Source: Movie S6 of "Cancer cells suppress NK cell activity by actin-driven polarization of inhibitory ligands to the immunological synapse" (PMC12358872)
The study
The authors mix human natural killer (NK) cells with human breast cancer cells and examine the actin cytoskeleton of the cancer cell, the contact between the two cells (the immunological synapse), and the response of the NK cell.

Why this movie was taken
It is one of a set of live confocal time-lapses of individual encounters. The targets are MDA-MB-231 cells stably expressing Emerald-LifeAct, which labels F-actin (green). Primary NK cells from healthy donors are labelled with CMRA dye (red). The medium contains SYTOX Blue, a dead-cell stain (cyan). Target cells were seeded on poly-D-lysine shortly before imaging, and NK cells were added at the start of recording; 37 °C. No drug treatment is mentioned. Left panel: the merged colours, over what appears to be a grey transmitted-light image. Right panel: F-actin signal alone in pseudocolour; no colour key is shown. No clock or scale bar is visible in the frames supplied, and the frame interval is not stated. The file has 100 frames but only about 13 distinct images.

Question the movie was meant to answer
How do the target cell's F-actin and its condition behave over time in relation to NK cells?

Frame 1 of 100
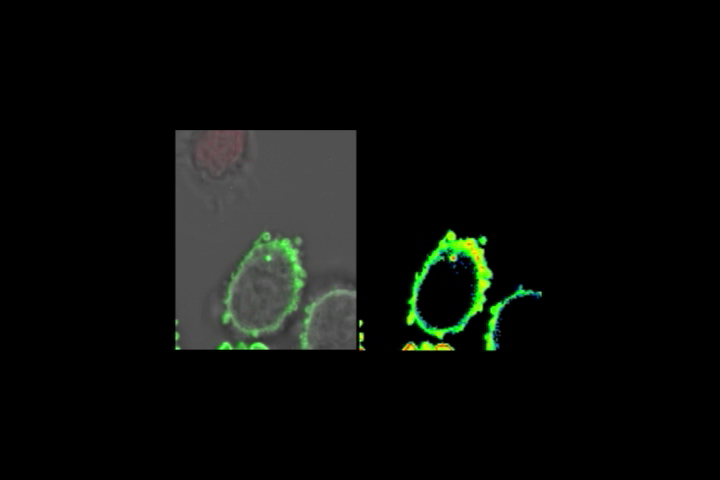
A natural killer (NK) cell and a breast cancer cell are still apart, so this frame shows the tumour cell's actin before this NK cell touches it. NK cells are known to probe targets through activating and inhibitory receptors. When activation wins, they build an immunological synapse and release perforin and granzymes into the cleft, which can kill the target within minutes to hours. The target's own cortex may matter too: in earlier work on breast cancer cells, F-actin massing at the synapse went with resistance to killing. The experiment asks whether this target reorganises its actin on contact, and whether it survives.

The CMRA-labelled NK cell lies several micrometres or more away, with a ruffled edge toward the target, probably a motile cell's lamella. The tumour cell is rounded, as expected soon after seeding, and LifeAct outlines a continuous cortex studded with small blebs or protrusions. F-actin already appears denser at the end nearer the NK cell and along the flank facing a neighbouring tumour cell. Without contact, this asymmetry cannot be a synaptic response to this NK cell; it probably reflects ongoing blebbing or incomplete spreading. No SYTOX Blue signal is visible, so the target's membrane appears intact.

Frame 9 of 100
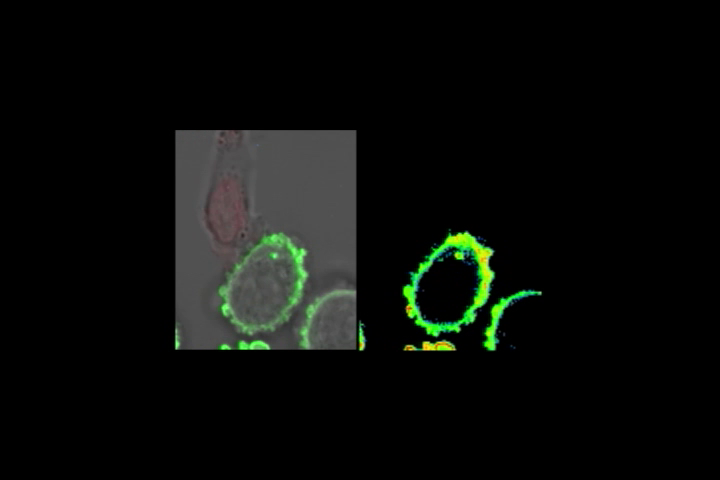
The NK cell has crawled to the tumour cell and appears to be making first contact, the probing step that precedes any decision to kill. Its CMRA-labelled body is elongated along the direction of travel, as expected of a migrating lymphocyte; part of it lay outside the field before, so lengthening cannot be claimed. A thin, faintly labelled leading edge meets the target's near flank, with ruffles reaching toward the adjacent end. The labelled material trailing behind could be its uropod or a second NK cell. Actin polymerisation at the front probably drives this advance, while receptors there begin sampling the target's surface.

The tumour cell has not massed F-actin under this contact: LifeAct stays thin along the touched flank, at about the pre-contact level, and the densest cortex is still at the end and on the opposite flank. That supports a pre-existing asymmetry. Blebs have changed shape and position all round the cortex, including away from the NK cell, so this turnover is probably not a contact response. SYTOX Blue remains absent from the target, giving no sign of membrane damage.

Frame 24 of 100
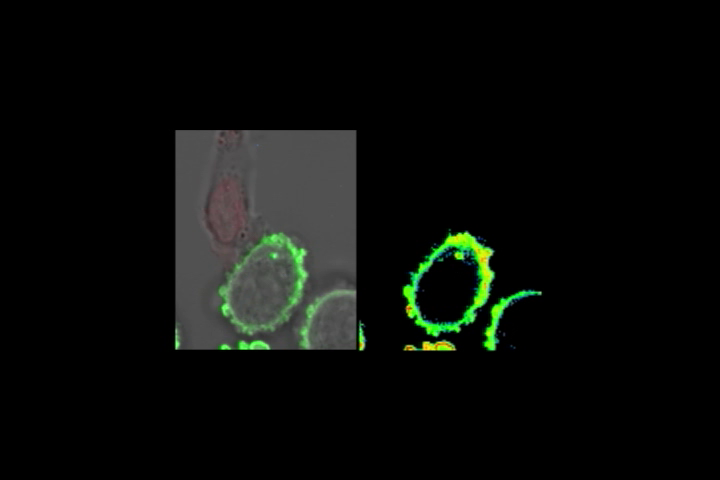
Neither cell shows any change over this interval, and this probably isn't a pause in the biology. Every bleb on the tumour cell, the bright F-actin spot just inside its cortex and the NK cell's outline all match the previous frame. A living, blebbing cortex normally remodels within seconds to minutes, so this is almost certainly the same recorded time point held on screen.

The encounter therefore still stands at apparent first contact. The NK cell's faint leading edge meets a flank where LifeAct remains thin, and the target shows no SYTOX Blue. This does not show that the contact is stable, or that the tumour cell is holding back an actin response or resisting attack. Those questions need a later time point.

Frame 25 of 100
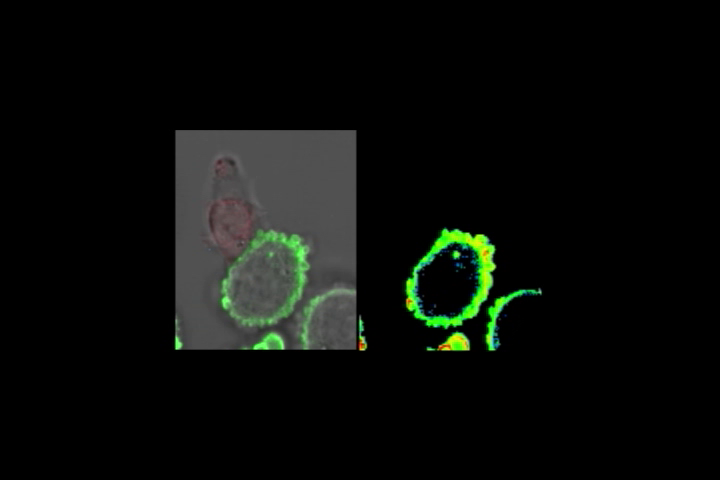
The NK cell is turning its first touch into a closer, broader contact, which fits early synapse formation, though shape alone cannot show that it has been activated. Its CMRA-labelled body has shortened, widened and moved up against the tumour cell's near flank. The labelled material behind now ends in a tapered tail that appears continuous with the body, so it is more likely this cell's uropod than a second NK cell. Actomyosin contraction at the rear probably pulls it in.

The tumour cell's flank under the NK cell is fairly straight with few blebs, but it already looked like that before contact and has not become measurably smoother. There is therefore no evidence that the NK cell is suppressing blebs there; it has settled on a flank that was quiet from the start. LifeAct remains thin along that flank, roughly half as bright as the far side, where the densest F-actin persists with the adjacent end, so no massing at the contact is evident yet. The target shows no SYTOX Blue signal, so there is still no sign of lysis.

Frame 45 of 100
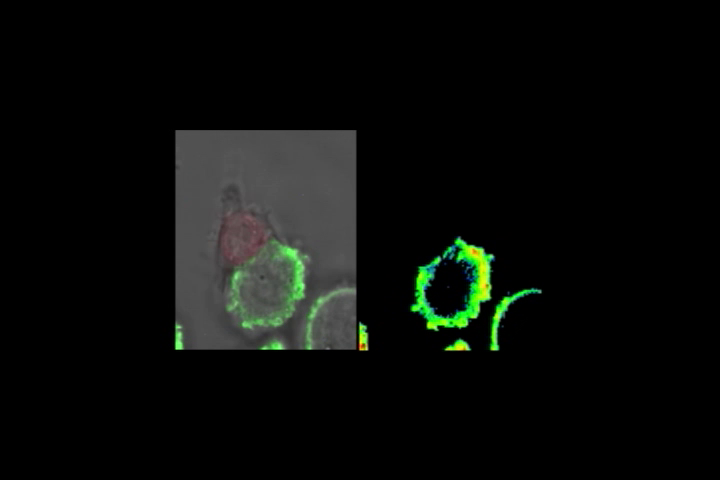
The NK cell has consolidated its contact into a broad, close-fitting interface, as expected of a maturing synapse. Its CMRA-labelled body has drawn up from an elongated crawling shape into a compact one flattened against the tumour cell, with only a short, weakly labelled tail behind. Polarity signalling and actomyosin contraction probably drive this change from migration to adhesion.

The tumour cell now has less F-actin under the NK cell than before: LifeAct there is broken and has fallen to less than half, while the far flank has become somewhat brighter. The cortex is thus more strongly polarised away from the NK cell, the opposite of synaptic massing. The target may be dismantling its cortex locally or shifting actin to the far side, or the NK cell's push may be stretching it thin. A tumour cell alongside keeps its cortical LifeAct and internal texture, so a shift of focus is unlikely to explain the loss, though a tilted interface could exaggerate the gaps.

The target's outline is also about a fifth smaller and more angular, with ragged projections replacing many rounded blebs. That could be contraction or early injury. No SYTOX Blue signal is evident, so lysis has not been shown.

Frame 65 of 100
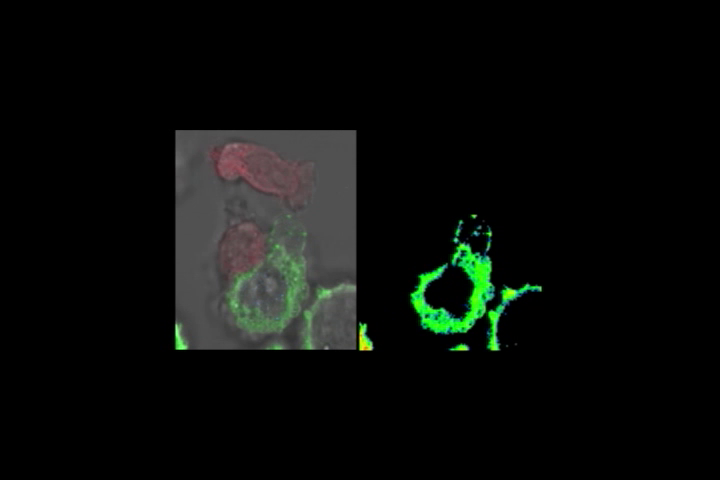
The tumour cell now looks injured, most likely by the attached NK cell. A large balloon has swollen from its end beside the contact, outlined only by sparse LifeAct puncta, as expected where membrane has lifted off its supporting cortex. Perforin damage with water entry, or granzyme-driven contractility and blebbing, could produce this; neither is visible directly.

The remaining cortex is losing F-actin as well as reorganising. The dense far flank has dropped to about half its LifeAct brightness and become a broader, more even, porous band. Neighbouring tumour cells keep their signal, so bleaching is unlikely; filaments are probably being disassembled across the cell. F-actin still has not massed under the NK cell: a thin, more continuous rim lines part of the interface, and a gap persists where the contact meets the balloon's base. The nucleus stands out more clearly, with a few faint speckles over it, absent at earlier stages and from a neighbouring cell, that may be the first SYTOX Blue entry, though too weak to establish lysis.

The first NK cell stays attached and rounded. More CMRA-labelled material, one elongated NK cell or two overlapping, has arrived near the balloon without clearly touching it. The ragged outline noted earlier now looks more like early injury.

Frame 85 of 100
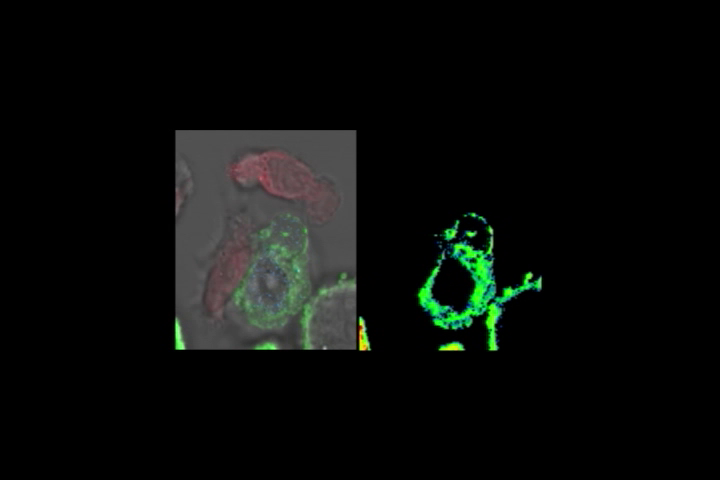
The tumour cell's membrane now appears to be failing. SYTOX Blue speckles, barely detectable before, now cover roughly a quarter of the nuclear area, especially around its edge, and some lie in the balloon; a neighbouring tumour cell has none. SYTOX Blue fluoresces when bound to nucleic acid, so this fits dye leaking through damaged membrane. The signal is still dim and granular rather than filling the nucleus, so dye entry is probably at an early stage.

The balloon persists at about the same size, but LifeAct now traces more of its rim, with a patch inside and another at its base. Healthy blebs rebuild a cortex and retract within a minute or two (PMC4632591); this one has regained some F-actin without clearly shrinking. The rest of the cell goes the other way: its main F-actin band is patchier and has dimmed further, and the flank beside the NK cell remains thin, so there is still no massing there.

The attached NK cell has lengthened about one and a half times and slid along that flank, with a ragged tail near the balloon. It is probably returning to a motile shape, perhaps preparing to leave, though it still touches the target. The other CMRA-labelled material has crept sideways, extending its front along the balloon, but a gap as wide as before remains, so no second contact is evident.

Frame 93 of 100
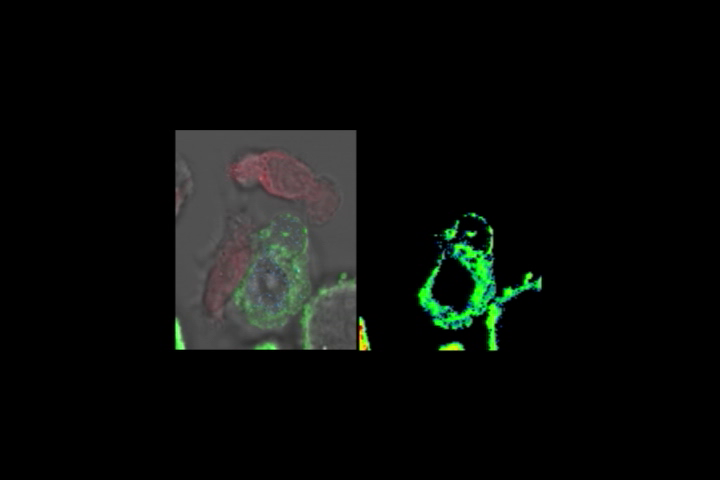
Neither the tumour cell nor the NK cells visibly changed over this interval. Every SYTOX Blue speckle, each LifeAct patch on the balloon and the attached NK cell's ragged tail match the previous frame, so this is almost certainly the same recorded time point held on screen again, not a stalled death process.

The encounter therefore still stands at a swollen, injured target with sparse SYTOX Blue over its nucleus and in its balloon, no F-actin massed under the attached NK cell, and that NK cell still touching the flank. The unchanged speckles cannot show that dye entry has stopped or that the tumour cell has resealed its membrane, and the persistent contact cannot show that the NK cell is staying engaged. If membrane failure is under way, a later time point should show SYTOX Blue filling the nucleus more strongly and evenly; without that, lysis remains probable but incomplete.

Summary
NK cells crawl onto targets, weigh activating against inhibitory signals, and, if activated, are known to deliver perforin and granzymes across a synapse. The movie holds only six recorded time points (from frames 1, 9, 25, 45, 65 and 85). The tumour cell began rounded and blebbing, with F-actin already denser at one end and along the far flank (frame 1). The NK cell made apparent first contact by frame 9, broadened it by frame 25, and was compact and flattened against the target by frame 45. LifeAct under it had then fallen to less than half and was broken, while the far flank was somewhat brighter. By frame 65 a large balloon had swollen beside the contact, the far-flank F-actin had dropped to about half, and the first faint SYTOX Blue speckles lay over the nucleus. By frame 85 these covered roughly a quarter of the nuclear area, LifeAct traced more of the balloon's rim, and the rest of the cortex had dimmed further. The attached NK cell had elongated along the flank. Other CMRA-labelled material lay near the balloon without visible contact. Frame 93 repeats that state. The frame interval is unknown, so these stages cannot be given in minutes.

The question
The movie answers most of it. This target did not mass F-actin at the NK contact: LifeAct was thin there at first touch (frames 9–25), as it had been before contact, lower and broken at frame 45, and still without accumulation at frames 65–93. The target then ballooned, lost cortical F-actin and began to take up SYTOX Blue (frames 65–93), while neighbouring tumour cells kept their LifeAct, which argues against bleaching. This order fits a susceptible cell injured after contact without a synaptic actin response. In earlier work, synaptic F-actin in breast cancer cells went with resistance (PMC10585106). SYTOX Blue never filled this nucleus. In Movie S5 of the same set, a dying target also ballooned, then showed dye first around the nuclear edge and later throughout, so this recording probably ends during membrane failure. One encounter cannot show that lack of F-actin caused susceptibility, and a brief response between the six time points, or outside this optical section, could be missed.

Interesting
First, target F-actin thinned under the NK cell, and polarised away from it, before ballooning (frame 45). The target may dismantle its cortex locally or shift it, or NK pressure may stretch it. I am fairly sure of the thinning, since a neighbouring cell stayed bright and sharp, but not of its cause. Fast three-dimensional imaging with a membrane marker, comparing killing-competent and perforin-deficient NK cells, would test this.

Second, the balloon regained LifeAct along its rim without shrinking, while the rest of the cortex lost it (frames 65–85). The injured cell may still be rebuilding cortex locally but failing to contract it. A change of optical section through the balloon is possible, so my confidence is moderate. Imaging myosin II and ezrin alongside LifeAct would help.

Third, the first NK cell elongated and slid along the injured target while still touching it (frame 85). NK cells are known to detach from killed targets and move on (PMC6122987), so it may be starting to disengage, but the movie ends before any departure. The other CMRA-labelled material, probably one or two NK cells, moved alongside the balloon without closing the gap, so recruitment is not shown. Longer tracking with NK calcium and degranulation reporters, comparing arrivals at injured and intact targets, would distinguish these.

